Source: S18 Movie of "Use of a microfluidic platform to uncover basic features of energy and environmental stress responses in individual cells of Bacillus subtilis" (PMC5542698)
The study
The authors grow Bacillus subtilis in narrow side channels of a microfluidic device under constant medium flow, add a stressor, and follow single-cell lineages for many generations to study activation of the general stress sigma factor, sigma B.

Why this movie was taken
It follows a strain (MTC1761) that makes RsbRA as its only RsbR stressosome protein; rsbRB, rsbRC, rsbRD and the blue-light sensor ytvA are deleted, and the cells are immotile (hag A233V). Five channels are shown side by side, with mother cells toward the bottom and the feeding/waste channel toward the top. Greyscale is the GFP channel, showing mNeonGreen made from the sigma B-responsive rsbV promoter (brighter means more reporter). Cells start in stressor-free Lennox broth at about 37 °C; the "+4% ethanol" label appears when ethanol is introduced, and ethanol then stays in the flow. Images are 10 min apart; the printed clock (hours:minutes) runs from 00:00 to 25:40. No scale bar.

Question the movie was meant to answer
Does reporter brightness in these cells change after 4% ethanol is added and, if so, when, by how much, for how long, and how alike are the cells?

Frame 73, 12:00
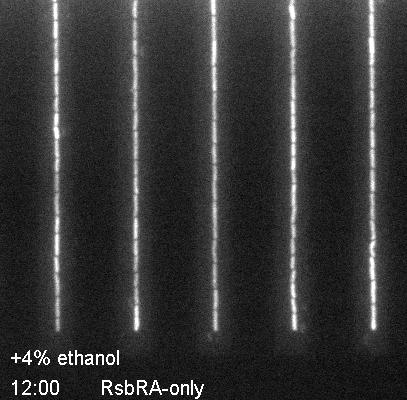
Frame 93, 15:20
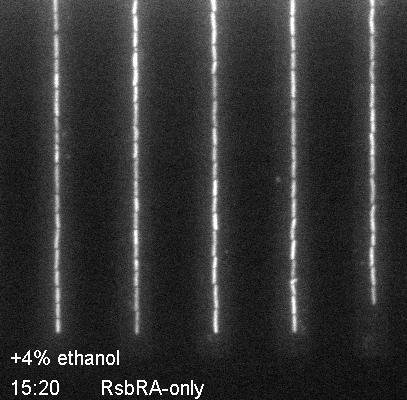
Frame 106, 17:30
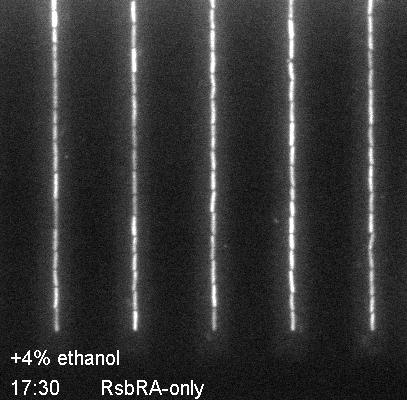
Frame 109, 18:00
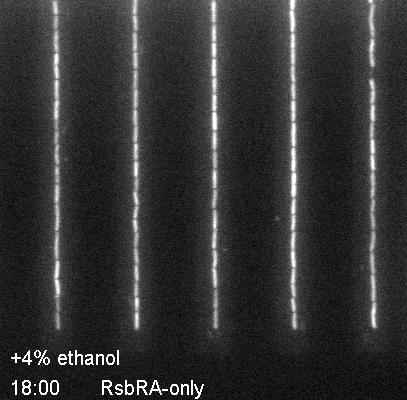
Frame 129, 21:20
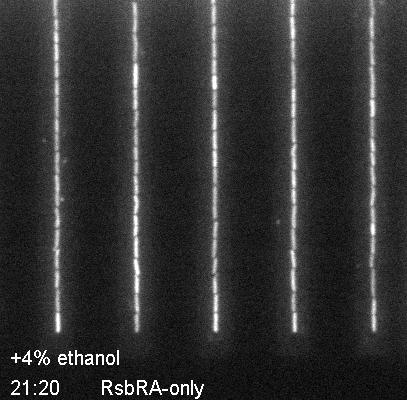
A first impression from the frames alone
Mother cells keep switching between dim and bright for 14 hours in constant ethanol. Seen: after the common surge, mothers change rank without synchrony. The second is bright at 12:00, dim by 15:20, bright by 16:50 and 18:00, dim by 19:10, bright by 20:10, dim at 21:20, and bright cells arise again near its closed end by 24:10. The third goes the other way at several of these times. Known: growth only dilutes a stable reporter, so a held mother that brightens several-fold faster than growth slows must be making new mNeonGreen. Inference: the first response is a shared pulse, but the lasting state may consist of separate cell-by-cell bursts, from variable RsbT release by RsbRA-only stressosomes, from noise in the RsbW/RsbV/sigma B loop, or from general expression noise. The background asks about onset, size, duration and likeness; this late loss of likeness is not in it.

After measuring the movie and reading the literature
Stressed mother cells drift in brightness, paper says so
After the shared first surge, the five filmed mother cells each drift up and down about two-fold in stress-reporter brightness while ethanol stays constant; the paper already states and plots this, and here it looks like graded fluctuation and not on/off switching.

What cannot be settled comes first. This movie shows the sigma B reporter alone, so sigma B noise and general expression noise cannot be told apart; the constitutive mNeptune is not in it. And the test for inheritance of the changes is not significant in lineage 2, the first reader's clearest example (p 0.22).

The observation itself holds. In constant 4% ethanol, five of five RsbRA-only mothers share one surge and then drift apart, each over a 1.6 to 2.1-fold range, against 3-5% measurement scatter. Lineage 2 goes 1115, 540, 910, 885, 694, 977, 727, 606 and 852, and lineage 3 opposes it from f93 to f109.

Most of this looks biological. Inheritance predicts that a mother's change reappears up the channel after a growth delay. Sixty pixels away it does so beyond a time-shift null in four of five lineages, but in only two at 100 px and one at 150 px. The delay grows in order with distance in lineages 1, 2 and 3, but not in 4 and 5. A common focus or lamp change would act at once everywhere: imposing one gives a correlation of 0.32-0.41, while the real lag-0 value is about zero. A small focus share remains possible, since brighter mothers look narrower in several lineages.

New synthesis is needed: cells double every ~42 min, so dilution over lineage 2's 90-min rise would leave 0.23, yet it gains 1.67-fold. But 'switching' and 'separate bursts' go further than the data. Production never falls below 0.33 of its mean in any of the five, and brightness has one peak. Production noise with 10-20 min of memory plus dilution fits the autocorrelation; overlapping bursts are not excluded.

It is not special to this strain and dose: all three other responding ethanol movies vary about as much. Inheritance there is clear in wild type (five of five), partial in RsbRC-only (one of three) and weak in RsbRA-only at 2% (one of five), where common drift may contribute.

The source paper already says that after the spike RsbRA-only cells varied 'within a relatively narrow range but with no discernible pattern, suggesting stochastic fluctuations', and describes this movie's sustained phase as more variable. Figs 5 and 6A and S7-S9 plot it; S5 gives the averages. What remains is a possible difference in memory between strains, whose errors overlap. I score it low.

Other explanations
1. Separate sigma B bursts over a basal level (first reader): ~15%. For: the paper itself says 'more-frequent response spikes' for this condition. Against discrete bursts with quiet gaps: no near-zero production in 5 of 5, one-peaked histogram. Overlapping small bursts are not excluded; no burst-detection test was run.
2. Focus, lamp or clipping as main cause: ~5%. For: width correlation in up to 4 of 5; imperfect channel specificity. Against: lag-0 r near zero where an imposed common change gives 0.32-0.41.
3. Mother replacement: ~5% for lineages 2 and 3. Bottom-edge SD 1.3 and 2.1 px, but cells were not tracked one by one; lineage 5 near f93 and lineage 3 near f79-81 could be such events.
4. Growth-rate change alone: <2%; growth steady.
5. Source: stressosome RsbT release, RsbW/RsbV/sigma B loop, or general expression noise. Untested. Similar variation in wild-type and RsbRC-only cells gives no reason to single out RsbRA stressosomes.

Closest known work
PMC5542698 (source, opened) is nearest: same strain, dose, movie and claim. Left as new: only the growth-corrected production range and the memory estimate from five lineages.
PMC9765535 (passages opened): RsbRA-only and wild type stereotyped transient; stochastic repeats in other single-RsbR strains; asks for their cause. 2% ethanol, not 4%.
PMC10431680 (passages opened): model in which the core sigma B circuit yields a single pulse or stochastic pulsing; a candidate cause, no new RsbRA-only cell data in the parts read.
PMC4750204 (passages opened): bacterial production noise 0.48 reduced to 0.15 in concentration by dilution; similar size, different reporter.
PMC10900884 (passages opened): fitness of single-RsbR strains in ethanol; no fluctuation analysis in the parts read.

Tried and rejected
- Bimodal switching: histogram one-peaked.
- Common focus/lamp change as main cause: lag-0 test, with imposed positive control.
- Anti-phase coupling of lineages 2 and 3: r -0.34 or -0.33 in one pair, mean -0.01 over ten pairs.
- Shorter RsbRA memory: overlapping errors.
- delta-rsbU as a negative for fluctuation: too dim and defocused. CCCP: no late signal.
- Septum segmentation of mothers: lengths too noisy, so bottom windows and kymograph stretch were used.
- Lineages with shifting edge or empty channel dropped from checks. A check failed midway and was rerun; its lineage 1 maximum of 3.11 came from the bent cell in the last frame.

